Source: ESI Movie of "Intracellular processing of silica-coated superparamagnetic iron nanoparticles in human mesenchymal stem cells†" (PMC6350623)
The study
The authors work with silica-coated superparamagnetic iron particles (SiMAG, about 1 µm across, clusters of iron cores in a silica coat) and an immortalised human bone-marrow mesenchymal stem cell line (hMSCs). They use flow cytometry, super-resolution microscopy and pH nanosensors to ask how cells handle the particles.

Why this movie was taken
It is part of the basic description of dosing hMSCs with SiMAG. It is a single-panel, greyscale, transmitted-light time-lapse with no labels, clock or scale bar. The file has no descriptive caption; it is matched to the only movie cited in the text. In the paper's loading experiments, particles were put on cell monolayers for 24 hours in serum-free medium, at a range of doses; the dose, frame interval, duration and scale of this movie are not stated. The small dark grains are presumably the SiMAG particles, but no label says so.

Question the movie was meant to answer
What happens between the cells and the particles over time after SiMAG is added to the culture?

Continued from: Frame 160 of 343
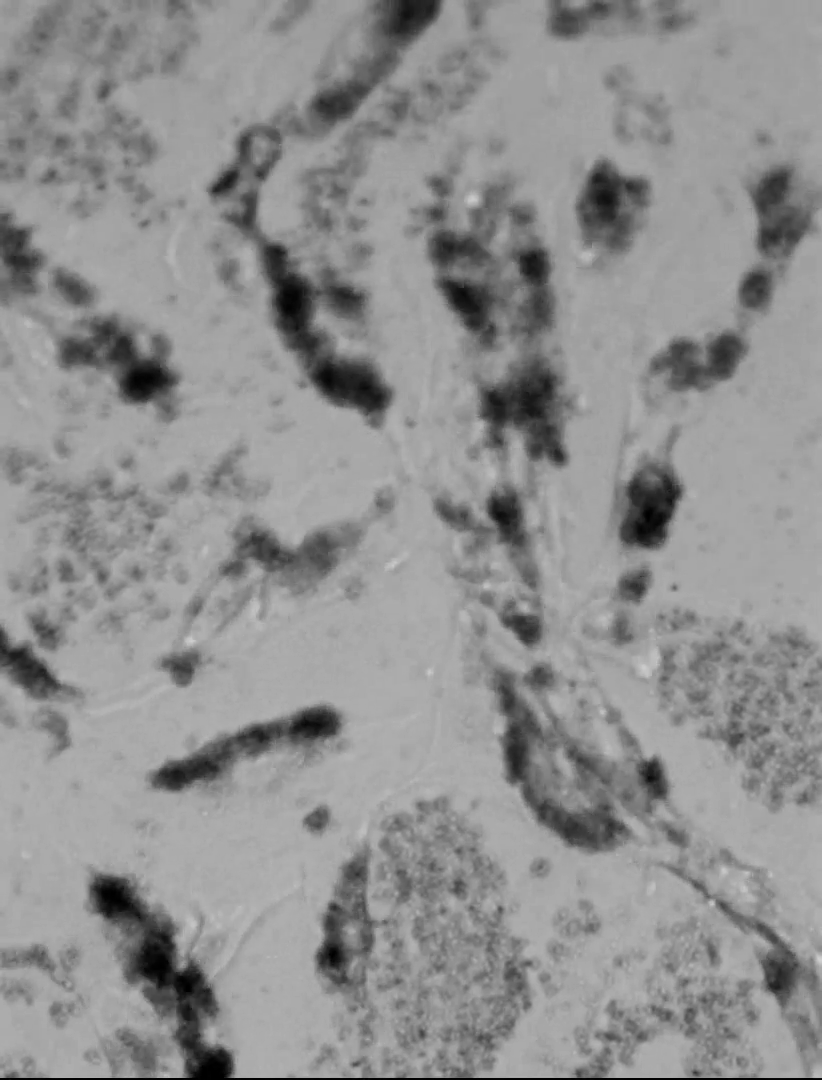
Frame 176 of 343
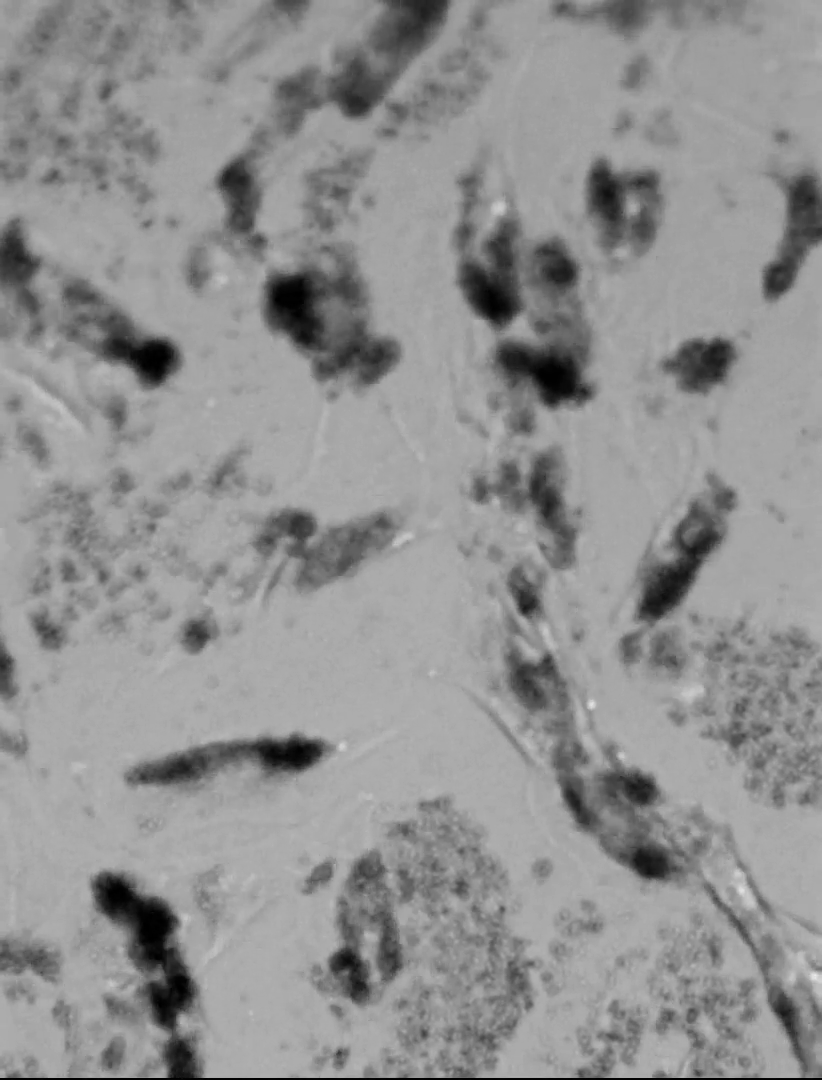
The stem cells are separating from one another and changing shape, each keeping its share of the grains. The long left-hand chain changes little at first, then its lower part shortens into a broad C around a paler centre and parts from the clump above. Thin, pale processes remain below it, probably stretched tails or retraction fibres. Near the top, the packed mass resolves into an elongated left load and a C-shaped right one with a gap between them. This favours two cells sliding apart over the single spreading cell suggested earlier. The beaded bridge at the far right also breaks.

The right-hand load lengthens into a spindle with a small clear ring toward one end and takes back the small clump left by the lobe. The nearby rosette opens into a horseshoe. Such recurring shapes suit grains packed around nuclei, but could also reflect folded cell edges. The centre-left cell loses its grain-lined tail, leaving a small clump apart.

Harvesting also reaches the lower-middle island. A loaded cell lying along its flank opens its grains into a loop and laps over the edge, and the island loses roughly a quarter of its exposed area. The lobe at the right-hand island likewise gathers its own new load as the edge recedes. Uptake remains unproven.

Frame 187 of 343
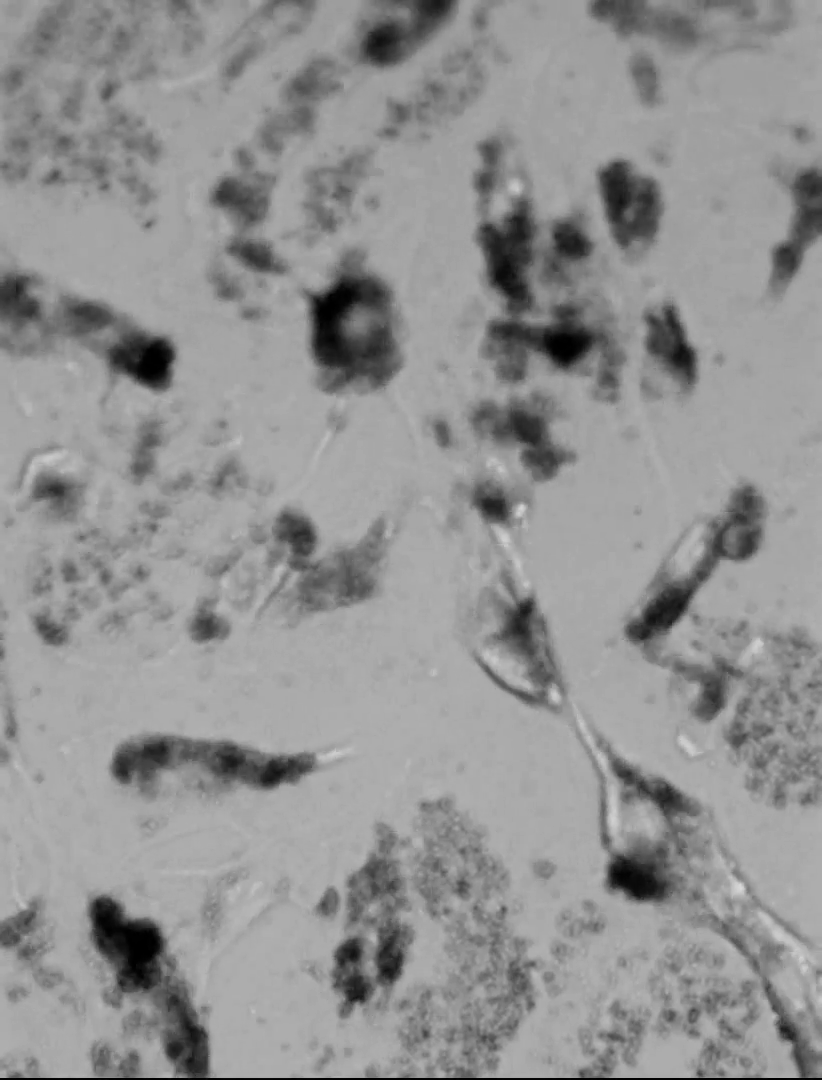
The stem cells along the diagonal bundle are pulling apart while staying tethered. The change is slow at first; then a gap opens in the bundle and is spanned by a narrow, bright strand, with a kite-shaped cell above and a dark load at the lower cell's edge. Taut sides and a thin bridge suggest opposing actomyosin tension on a stretched tail or a remaining cell-cell contact. No rounded stage precedes the split, so division is unlikely.

The upper-left load compacts into a thick ring around a bright centre, with fine threads still below it. This resembles the third cell before it divided, so mitotic rounding is possible, but grains around a nucleus would also fit.

Collection continues locally. The load newly gathered by the lobe at the right-hand island stretches into a branched strand beside bright folds and reaches the main load as the island's edge recedes. At the left, a bright-edged fold sweeps into the middle-left island over a darkening patch. The loop beside the lower-middle island breaks into clusters, and a pale gap opens along the island where grains have been removed. Engulfment is still not visible.

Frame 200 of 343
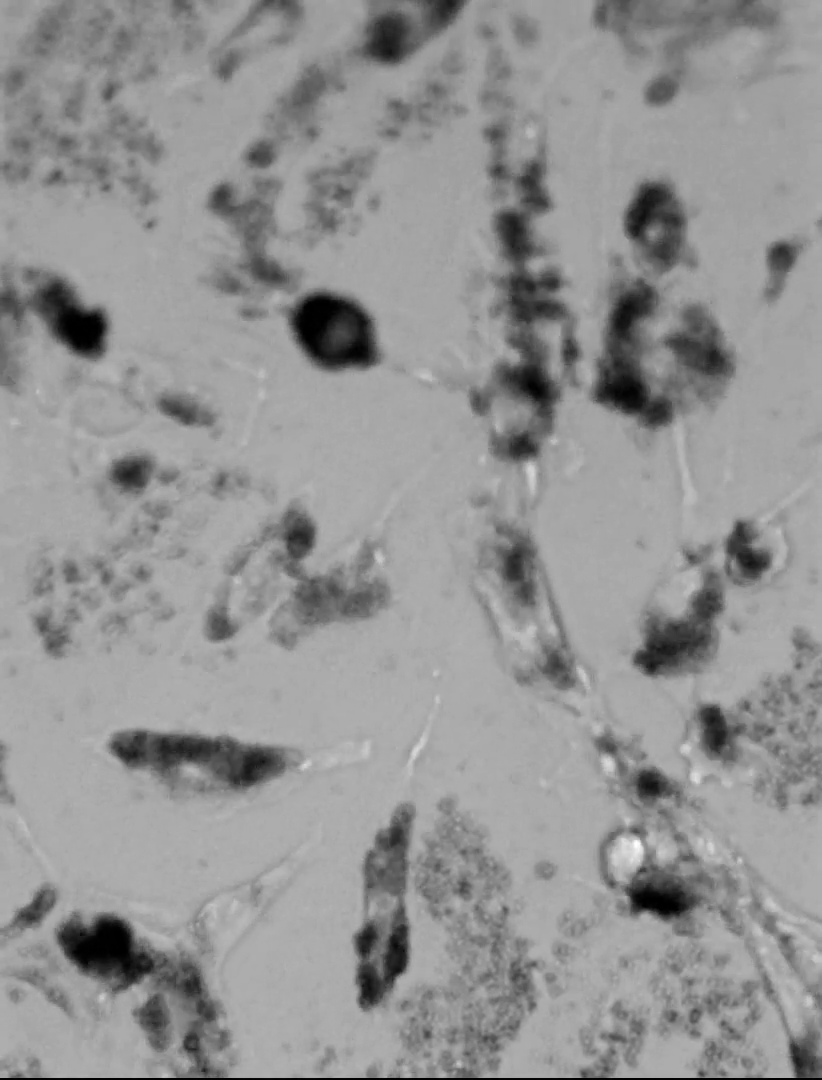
The stem cells are contracting and parting, each pulling its own load into a tighter outline. The upper-left cell holds its ring-like shape at first, then abruptly shrinks to a dense spindle and rounds up, with a fine thread, probably a retraction fibre, toward the central cells. This strengthens the case for mitotic rounding, but no split is visible and general retraction remains possible.

Near the top, a dark knot moves from the left column to the right-hand load; its bridge slants, thins and breaks as the left load stretches. Two cells pulling apart fits best, although some grains may have changed owner. Along the diagonal bundle the tether persists and now carries grains, while a clear, round swelling beside the lower load shrinks and brightens. This could be a bleb or a vacuole.

At the left, the bright-edged fold packs what it swept from the middle-left island into one compact clump, then carries it off bare ground. The lower-middle clusters align into a spindle beneath a thin process, suggesting a cell elongating with its load. At the right, the ringed end of the main load begins to pull away as a small, bright-edged body with its own grains, and the clump at the island compacts within a bright-edged lobe. Packing of this kind does not show uptake.

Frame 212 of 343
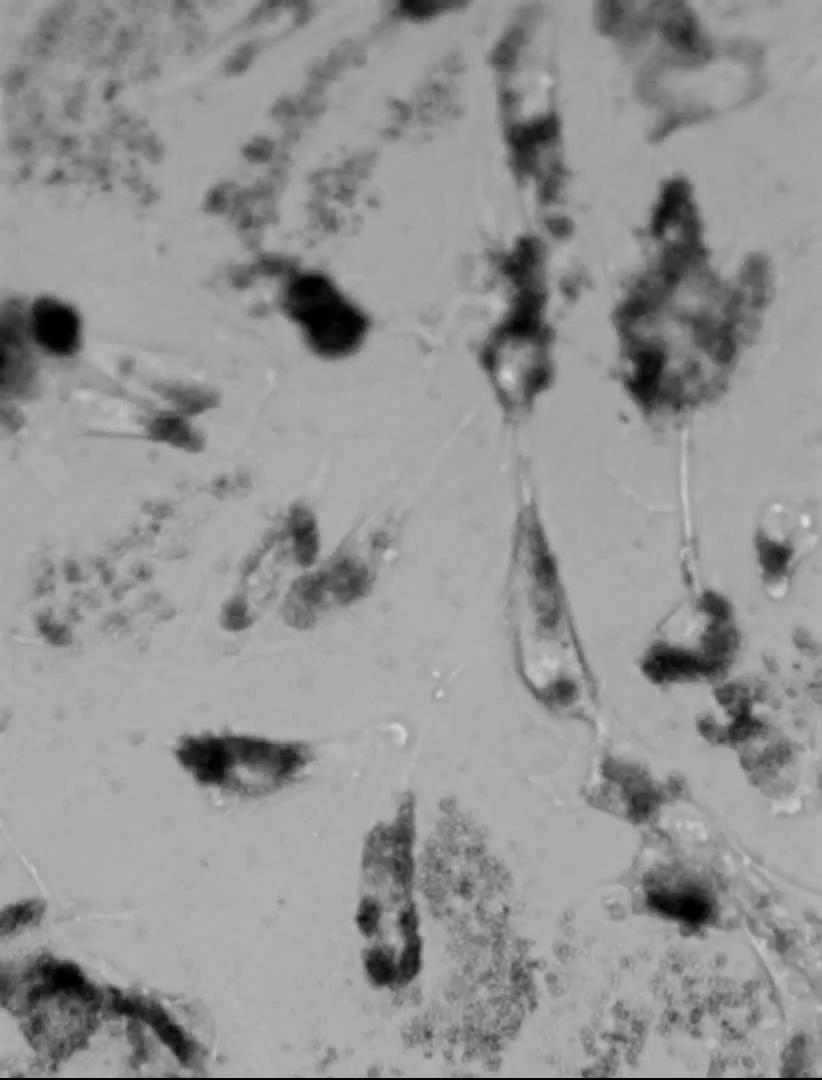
The upper-left stem cell divides, confirming mitotic rounding over simple retraction. It stays round, with a brightening centre, for the first third of the interval, then quickly pinches into two lobes that remain touching. Both lobes are densely dark, the clearest sign yet that a loaded cell passes grains to both daughters, although thickness and refraction also darken them and the shares cannot be measured.

Near the top, the left column pulls apart into an upper load and a lower star-shaped one joined by thin strands, while the right-hand load closes its gap into one mass. Along the diagonal bundle, the kite-shaped cell narrows into a taut teardrop, and the clear swelling disappears, favouring a transient bleb. The spindle load at lower left shortens late, probably by tail contraction.

At the right, the small bright-edged body parts completely from the main load, taking a knot of grains and keeping a bubbling margin. It may be a small cell or a fragment of one. Beside the island, the compact clump reopens into branched clusters as nearby grains are gathered, so those grains may still be surface-held.

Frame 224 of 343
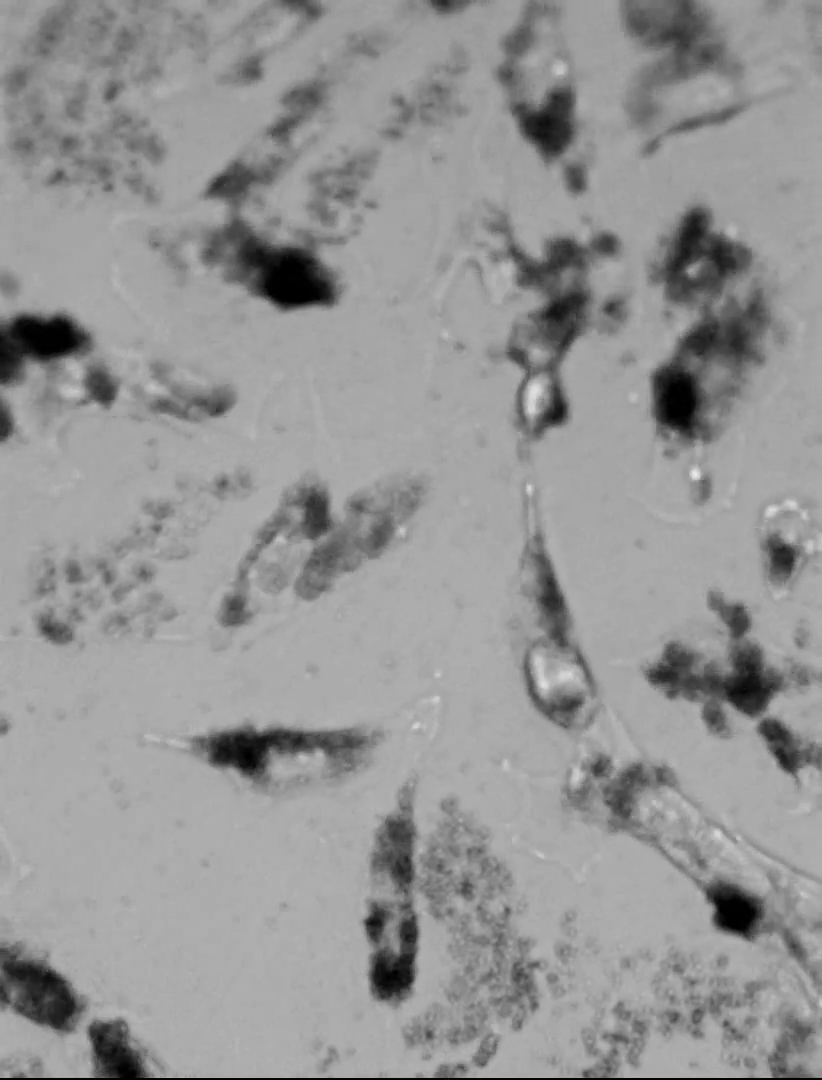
A fifth stem cell divides, at the base of the star-shaped load near the top. Its bright lower body first rounds up over most of the interval, then rapidly pinches into two lobes; the upper lobe is already dulling as it begins to respread. Most neighbouring grains lie against the upper daughter and a smaller clump flanks the lower, suggesting unequal sharing, although some may belong to an overlapping cell. The earlier upper-left daughters lose their paired round outline and spread, with one part still very dark and the other looser.

Along the diagonal bundle, the teardrop cell gathers into a clear, bright oval, possibly entering mitosis, while the cell below lengthens and packs its load at one edge. At the right, a long tether thins, breaks and recoils upward, indicating tension. The load it reached opens into branches and joins clusters from the shrinking island, so collection continues. The lower-middle island barely changes, and uptake remains unproven.

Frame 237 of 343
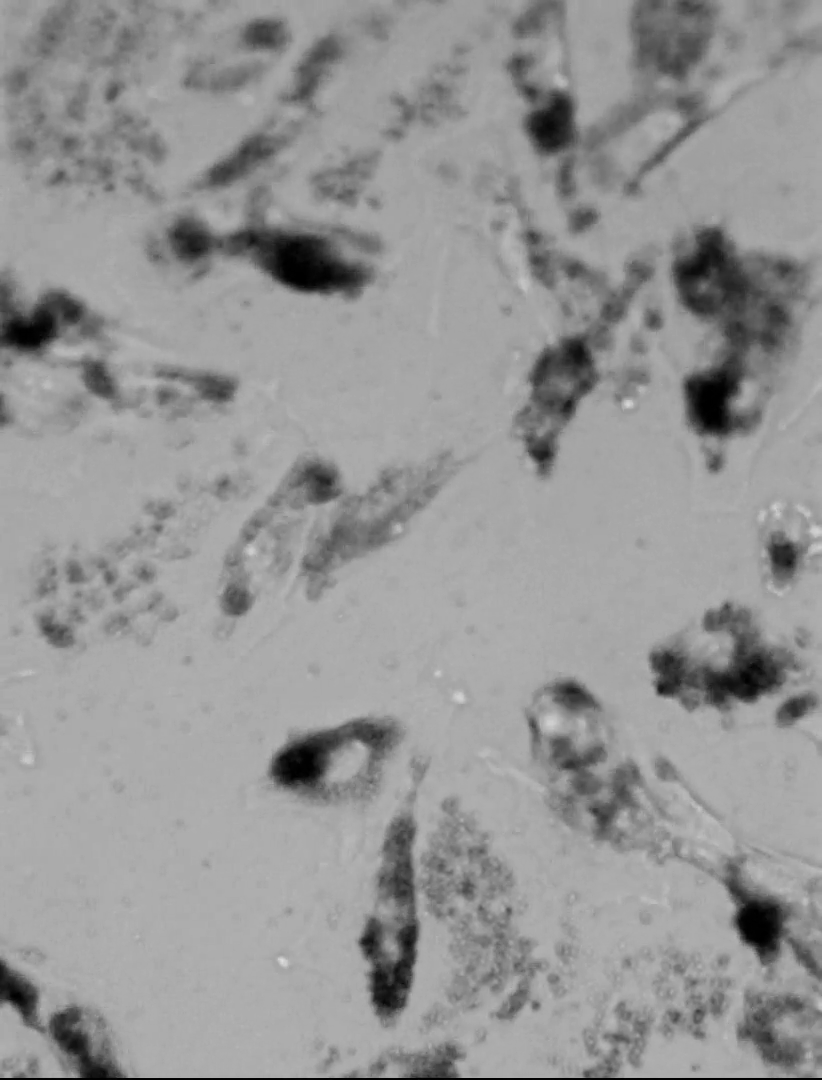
A sixth stem cell divides along the diagonal bundle, confirming that its clear oval was mitotic. The oval pinches into two refractile lobes early in the interval, while the cell still holds its grain-lined tether, then the daughters dull and begin to spread. Later the grains in the tether draw into two parts as it thins, and it breaks below a dark knot. The knot recoils up to the lower daughter of the fifth division and stays there, while the remaining grains settle as a dark cap on the upper daughter of the sixth. Recoil under actomyosin tension therefore splits one string of grains between neighbouring cells, although which cell owned the tether is uncertain. Within the sixth division the cap appears to favour one daughter, but shares cannot be measured.

The lower daughter of the fifth division loses its bright optics and flattens among dense grains, while the centre-left cell elongates, extending a fine process toward it. The lower-left spindle retracts its tail and packs its load around a clear, possibly nuclear centre. At the right, clusters close into a horseshoe, another shape consistent with perinuclear gathering. A loaded cell trims the lower end of the lower-middle island; uptake remains unproven.

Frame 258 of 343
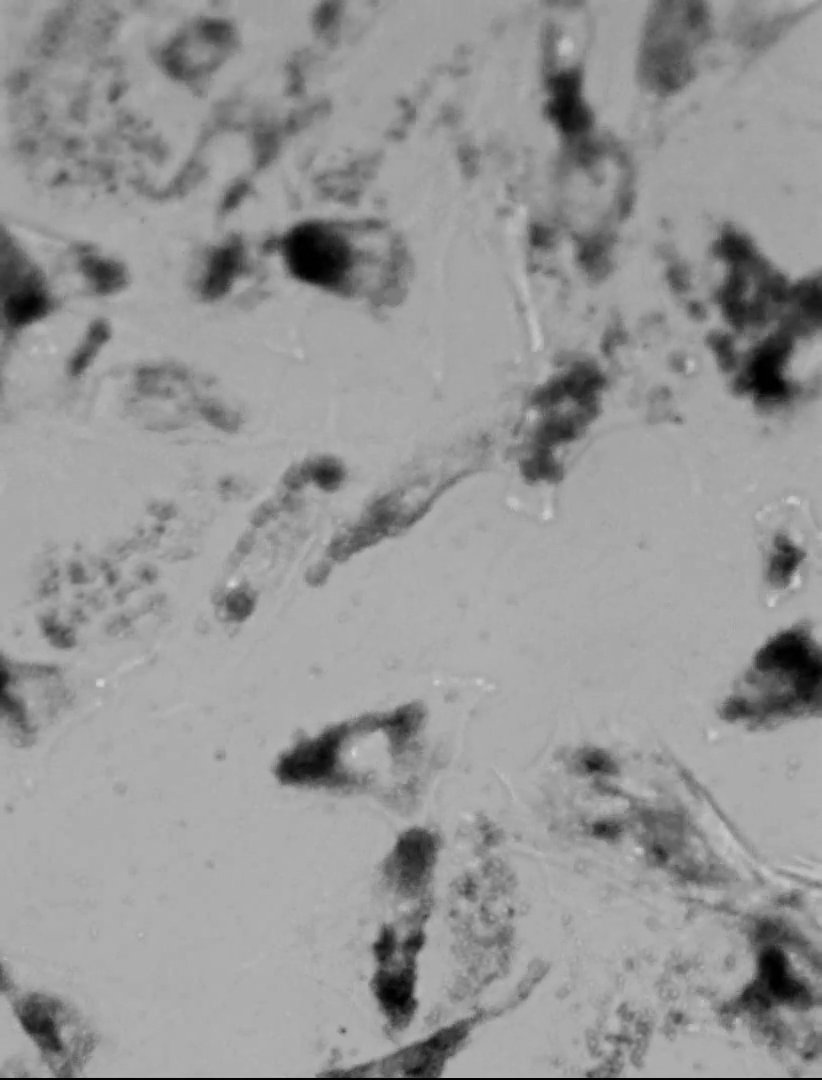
The stem cells spread again after division and keep working the dish. The lower-middle island thins further while the adjacent spindle-shaped load stays dark and thickens at its upper end, and a loaded cell sends a tapering process along the island's lower edge. Grains disappear along the margins that cells touch, while the remaining core stays dispersed, so clearance again follows contact and the grains are not simply stuck to the dish.

The upper daughter of the sixth division pushes out a pointed edge, then flattens; its dark cap breaks up into scattered clusters, so at least part of that packing came from rounding. Near the fifth division, a cell quickly extends a thin, bright-edged lamella while its load stays behind. Actin-driven protrusion with grains held rearward fits that segregation, on the surface or inside.

At the right, the horseshoe closes into a dense moving mass, weakening its nuclear reading; the central load's persistent clear oval strengthens that reading there. Uptake remains unproven.

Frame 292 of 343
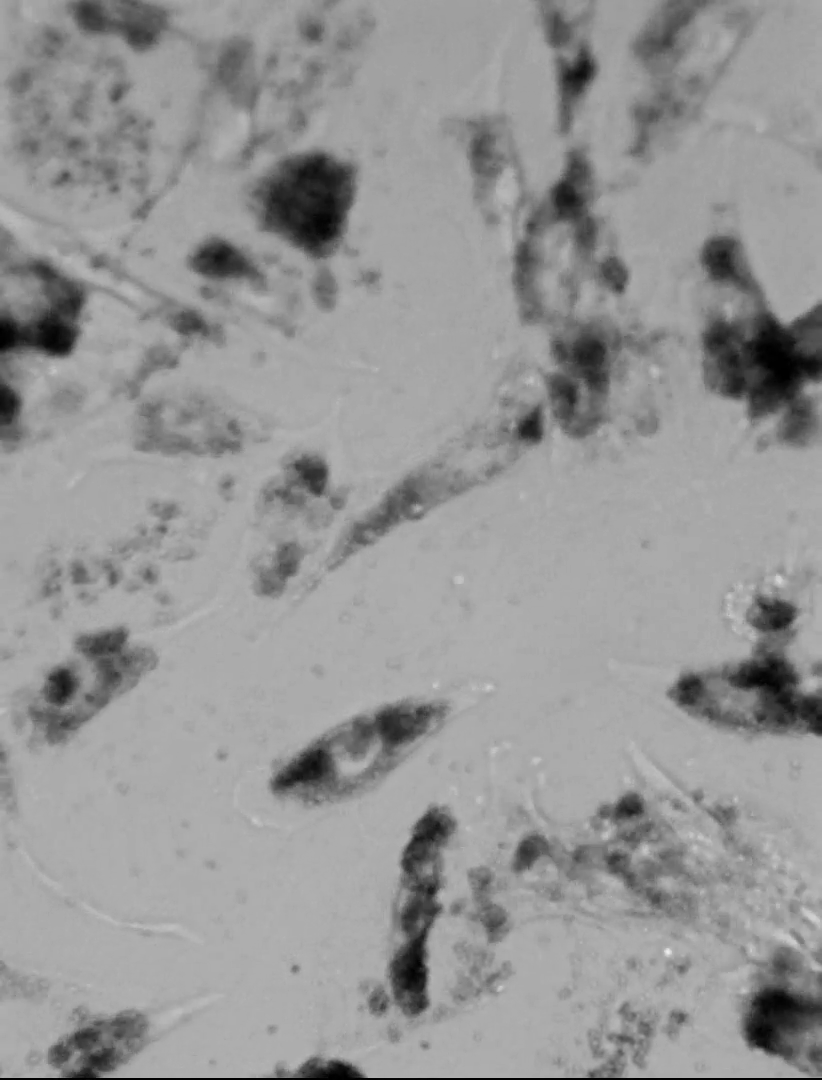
The stem cells are on the move with their loads, and one heavily loaded cell near the upper left rounds up. It first stretches into a slanting spindle, then quickly gathers nearly all its grains into one dense, compact body, leaving a small clump just below. Mitotic rounding is possible, as in the earlier divisions, but no split is visible and simple retraction would fit; so dense a load could hide the usual bright optics.

The central cell changes from a triangle to a slim spindle with grains packed at both ends of its persistent clear oval, strengthening the nuclear reading. It briefly spreads a thin lamella behind one tip. A loaded cell migrates in from the left and opens its grains around a paler centre.

Harvesting of the lower-middle island continues: its upper part condenses into clusters reaching toward the neighbouring spread cell, so more than one cell probably competes for it. At the right, a dark limb of the main load reaches the small body that pinched off earlier, draws back and touches it again, while that body's bright margin keeps bubbling, probably as ruffles or blebs. Uptake remains unproven.

